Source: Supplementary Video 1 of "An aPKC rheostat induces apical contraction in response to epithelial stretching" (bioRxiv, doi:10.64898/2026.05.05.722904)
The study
The authors use the follicle cells of Drosophila egg chambers, an epithelium that surrounds the germline cyst with its apical side facing the germline. They inhibit the kinase aPKC with drugs in cultured egg chambers and examine what happens to polarity proteins that aPKC phosphorylates, and to the cells.

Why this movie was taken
It follows one aPKC substrate, Yurt, live during treatment with the aPKC inhibitor CRT90 at 10 µM. Yurt is tagged with GFP at its own gene; the single greyscale channel shows GFP-Yurt, brighter where there is more of it. There is one panel, with two egg chambers in view, one only partly in the frame. There are 4 frames, 10 min apart, covering 30 min. The printed label reads "GFP-Yurt after 10µM CRT90 addition"; there is no clock, and the exact delay between drug addition and the first frame is not given. No untreated control is shown. Scale bar 10 µm.

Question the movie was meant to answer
Does the distribution of Yurt in the follicle cells change during CRT90 treatment, and if so where and how quickly?

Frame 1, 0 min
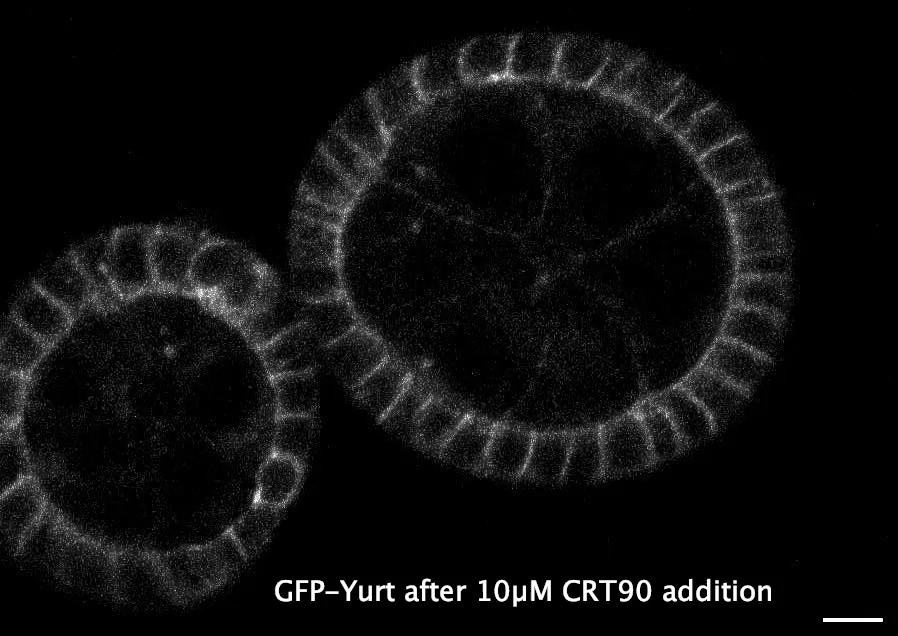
Each egg chamber is a germline cyst wrapped in a single layer of follicle cells, whose apical membranes face the germline and whose basal surfaces face outward. Yurt is a FERM-domain protein that associates with the cell cortex. In other work, it acts on the lateral side to oppose apical regulators such as Crumbs and aPKC, while apical aPKC phosphorylates Yurt and keeps it out of the apical domain (PMC8282337). CRT90 tests whether that exclusion needs continuous kinase activity: if it does, Yurt should build up apically once aPKC is blocked.

In this first frame the epithelium is an intact monolayer about 9 µm tall, and GFP-Yurt lines most lateral membranes, with weaker cytoplasmic signal and little at the basal surface. Yurt also already marks much of the germline-facing boundary: the line is uneven and stands out clearly along roughly two-thirds of each cyst, but typically it is about as bright as the lateral membranes, and in the larger chamber it is strongest at the corners where lateral membranes meet it. So apical exclusion is incomplete here. Because the drug is already present for an unknown time, this could be normal signal or an early response, and obliquely cut membranes may contribute. Faint lines between the nurse cells suggest some Yurt on germline membranes too. In the smaller chamber, one rounded follicle cell carries Yurt around its whole outline, including the basal side; it is possibly in mitosis, since follicle cells still divide at early stages, but no chromosome marker confirms this.

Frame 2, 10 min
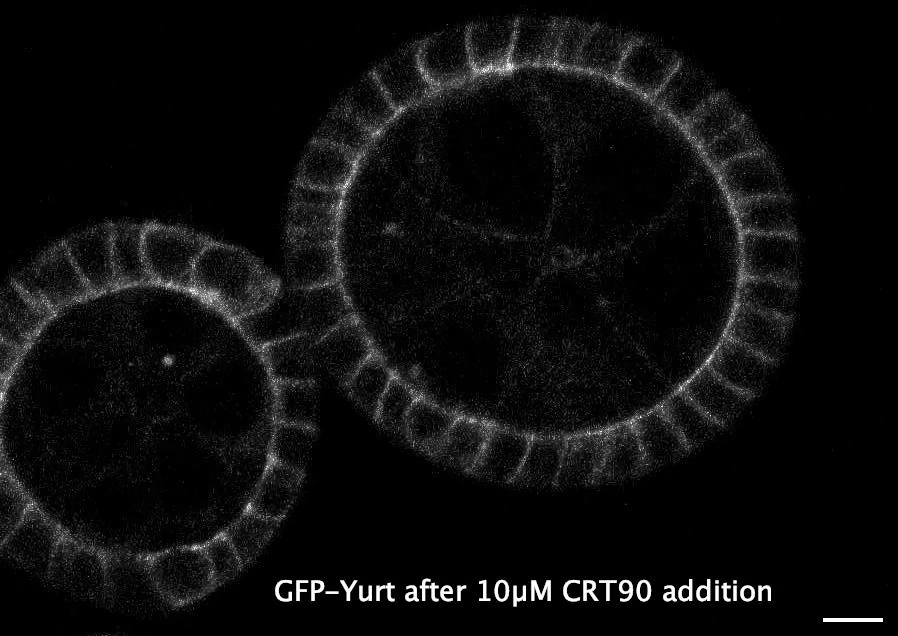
Yurt's balance is tipping toward the apical side of the follicle cells. In both egg chambers the uneven germline-facing signal has become an almost continuous line, but the gain itself is modest, about 10–15%; the lateral membranes have dimmed by about a fifth and the follicle-cell cytoplasm by a quarter or more, so the apical line is now roughly 1.3–1.5 times as bright as the lateral membranes. Because it runs across whole apical faces around most of each cyst, obliquely cut lateral membranes are an unlikely explanation. Light microscopy cannot separate follicle apical membrane from the apposed germline membrane, but the lines between nurse cells have not brightened, which favours the follicle side.

This fits continuous exclusion by aPKC: with the kinase blocked, phosphatases probably strip Yurt's phosphates, letting it bind the apical cortex. In other work, PP2A is the phosphatase that opposes aPKC on Yurt (PMC8282337). Ten minutes suggests redistribution of existing protein more than new synthesis, and both the cytoplasmic and lateral pools may be supplying it, although the nurse cells have dimmed slightly too, so part of that loss could be focus or bleaching. Lateral Yurt is still prominent and the monolayer remains intact, so Yurt's apical exclusion weakens before any obvious tissue breakdown. The cell at the site of the rounded, fully outlined one now has only a weak basal outline, still flanked by bright apical corners; it may have changed shape or left the focal plane.

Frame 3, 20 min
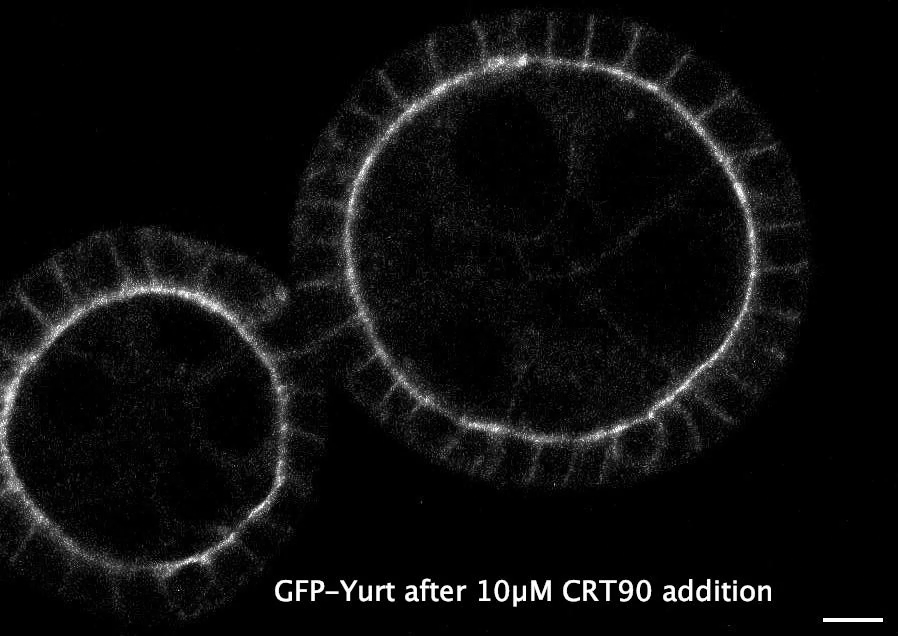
Apical capture of Yurt speeds up: the germline-facing line gains about half again in ten minutes and is now about three times as bright as the lateral membranes in both egg chambers. It has become continuous around each cyst, while the lateral membranes have dimmed by a further quarter or more. Opposite changes within the same cells rule out simple bleaching and point to existing Yurt moving, with lateral and cytoplasmic pools both likely sources, although a slight focal shift could contribute to the lateral fading.

Yurt probably exchanges between cortex and cytoplasm. Once aPKC can no longer phosphorylate it, molecules reaching the apical side would stay bound, draining the rest. Crumbs is the likely anchor: in other work, follicle cells lacking Crumbs, or carrying Crumbs with a mutated FERM-binding motif, failed to accumulate apical Yurt after aPKC inhibition (PMC8282337), though Crumbs is not labelled here. Yurt fills the whole apical face, and the excess at the cell corners has evened out in the larger chamber, so binding sites seem widespread. Nurse-cell boundaries remain faint, and the monolayer is still intact: Yurt's polarity is inverting before tissue architecture visibly fails.

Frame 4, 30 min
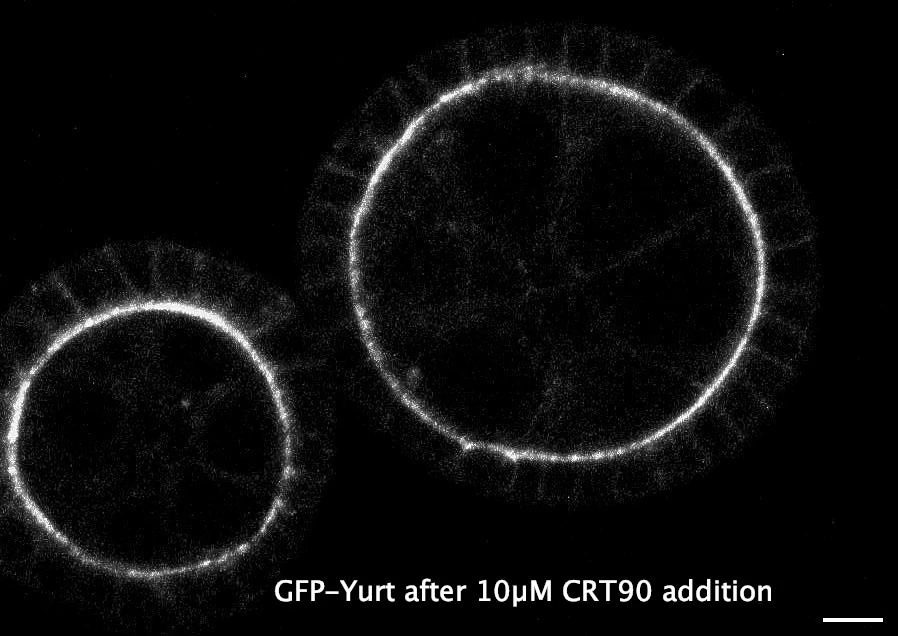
Yurt keeps moving to the apical side, and the follicle cells now hold most of their visible cortical Yurt there. Since 20 min the germline-facing line has brightened by about another quarter to a third in both chambers, so capture has not visibly stopped. In the larger chamber the lateral membranes have lost about 40% more and keep roughly a third of their first-frame brightness; in the smaller chamber the lateral lines that remain have changed little. Lateral depletion is therefore strong but partial. Bleaching explains little of it, since nurse-cell signal has fallen by only about a tenth over the half hour, and neither bleaching nor focal drift readily explains the apical gain around both cysts. Total follicle-cell signal has stayed within about 10% of its starting level in each chamber, as expected if existing Yurt is relocating.

This continued draining suggests that much lateral Yurt is exchangeable, not locked in place, and that apical binding sites outcompete lateral ones once aPKC no longer phosphorylates Yurt. The frames cannot show whether Yurt travels through the cytoplasm or along the membrane. The follicle cells still form a continuous monolayer about 9 µm tall, and their apical faces have not shrunk as a sheet, so Yurt's polarity reverses without overt collapse. In other work, overexpressed Yurt drives apical constriction, whereas aPKC inhibition alone did not do so prominently (PMC8282337); tension could still be rising here, because the germline resists compression, but no myosin is labelled. Without an untreated control, attributing this to aPKC inhibition remains an inference.

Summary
Follicle cells form a monolayer whose apical faces meet the germline. In other work, apical aPKC phosphorylates Yurt and keeps it off that membrane (PMC8282337). At 0 min, with CRT90 already present, Yurt lined most lateral membranes and also formed an uneven germline-facing line of similar brightness. By 10 min that line was almost continuous but only 10–15% brighter, while lateral and cytoplasmic Yurt had already begun to dim. The steepest rise came between 10 and 20 min, when the apical line gained about half again and reached about three times lateral brightness. By 30 min it was about 4–6 times as bright as the lateral membranes, which had fallen to about a third of their starting level in the larger chamber and a half in the smaller.

The likely mechanism is that Yurt exchanges between cortex and cytoplasm. Without aPKC activity, phosphatases such as PP2A leave it unphosphorylated, so it is captured apically, probably by Crumbs, which apical Yurt needs in aPKC-inhibited follicle cells (PMC8282337), and the other pools drain. Total follicle-cell signal stayed within about 10% of its starting level while its distribution reversed, favouring relocation over new synthesis. The monolayer stayed intact, about 9 µm tall, so Yurt's polarity reversed without overt tissue collapse.

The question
Yes: Yurt shifts from lateral membranes plus an uneven apical line to a mainly apical distribution. Apical gain is modest between 0 and 10 min, fastest between 10 and 20 min, and still continuing at 30 min, when some lateral signal remains. Both egg chambers respond around their circumference.

The movie answers where clearly and how quickly only partly. Drug delay is unknown, the apical signal at 0 min may already include some response, sampling is coarse, and no plateau is shown. Focal drift may affect lateral loss, but nurse-cell signal fell by only about a tenth, so bleaching is minor. With no untreated or phosphosite-mutant control, attribution to aPKC is well supported by known biology but not proven here.

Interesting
1. Lateral and cytoplasmic loss does not lag behind apical gain. In the first 10 min lateral membranes lost about a fifth and the cytoplasm a quarter or more, while the apical line gained only 10–15%. Yurt may leave its lateral sites before apical capture is fully effective, or a focal shift may exaggerate the early loss. Confidence is low to moderate, given four frames. Faster three-dimensional imaging, and photoconversion of lateral Yurt, would test this.

2. Nurse-cell membranes keep faint Yurt without visible enrichment. They may lack the apical anchor, or aPKC may not limit Yurt there. The lack of gain is fairly certain, its cause is not. Germline knockdown of GFP-Yurt would show which side of the interface holds the signal, and follicle-cell *crumbs* clones imaged live would show whether the anchor sets the speed.

3. One rounded follicle cell carried Yurt around its whole outline at 0 min, including the basal side, unlike its neighbours. Polarity may relax in mitosis, as in the fly notum, where aPKC spreads laterally at mitotic entry (PMC4359025), or this cell may simply be cut obliquely. The drug need not be the cause, since similarly outlined round cells appear in an undrugged but compressed GFP-Yurt chamber from the same study. Confidence is low. Imaging GFP-Yurt with a histone marker in undrugged chambers would distinguish these.

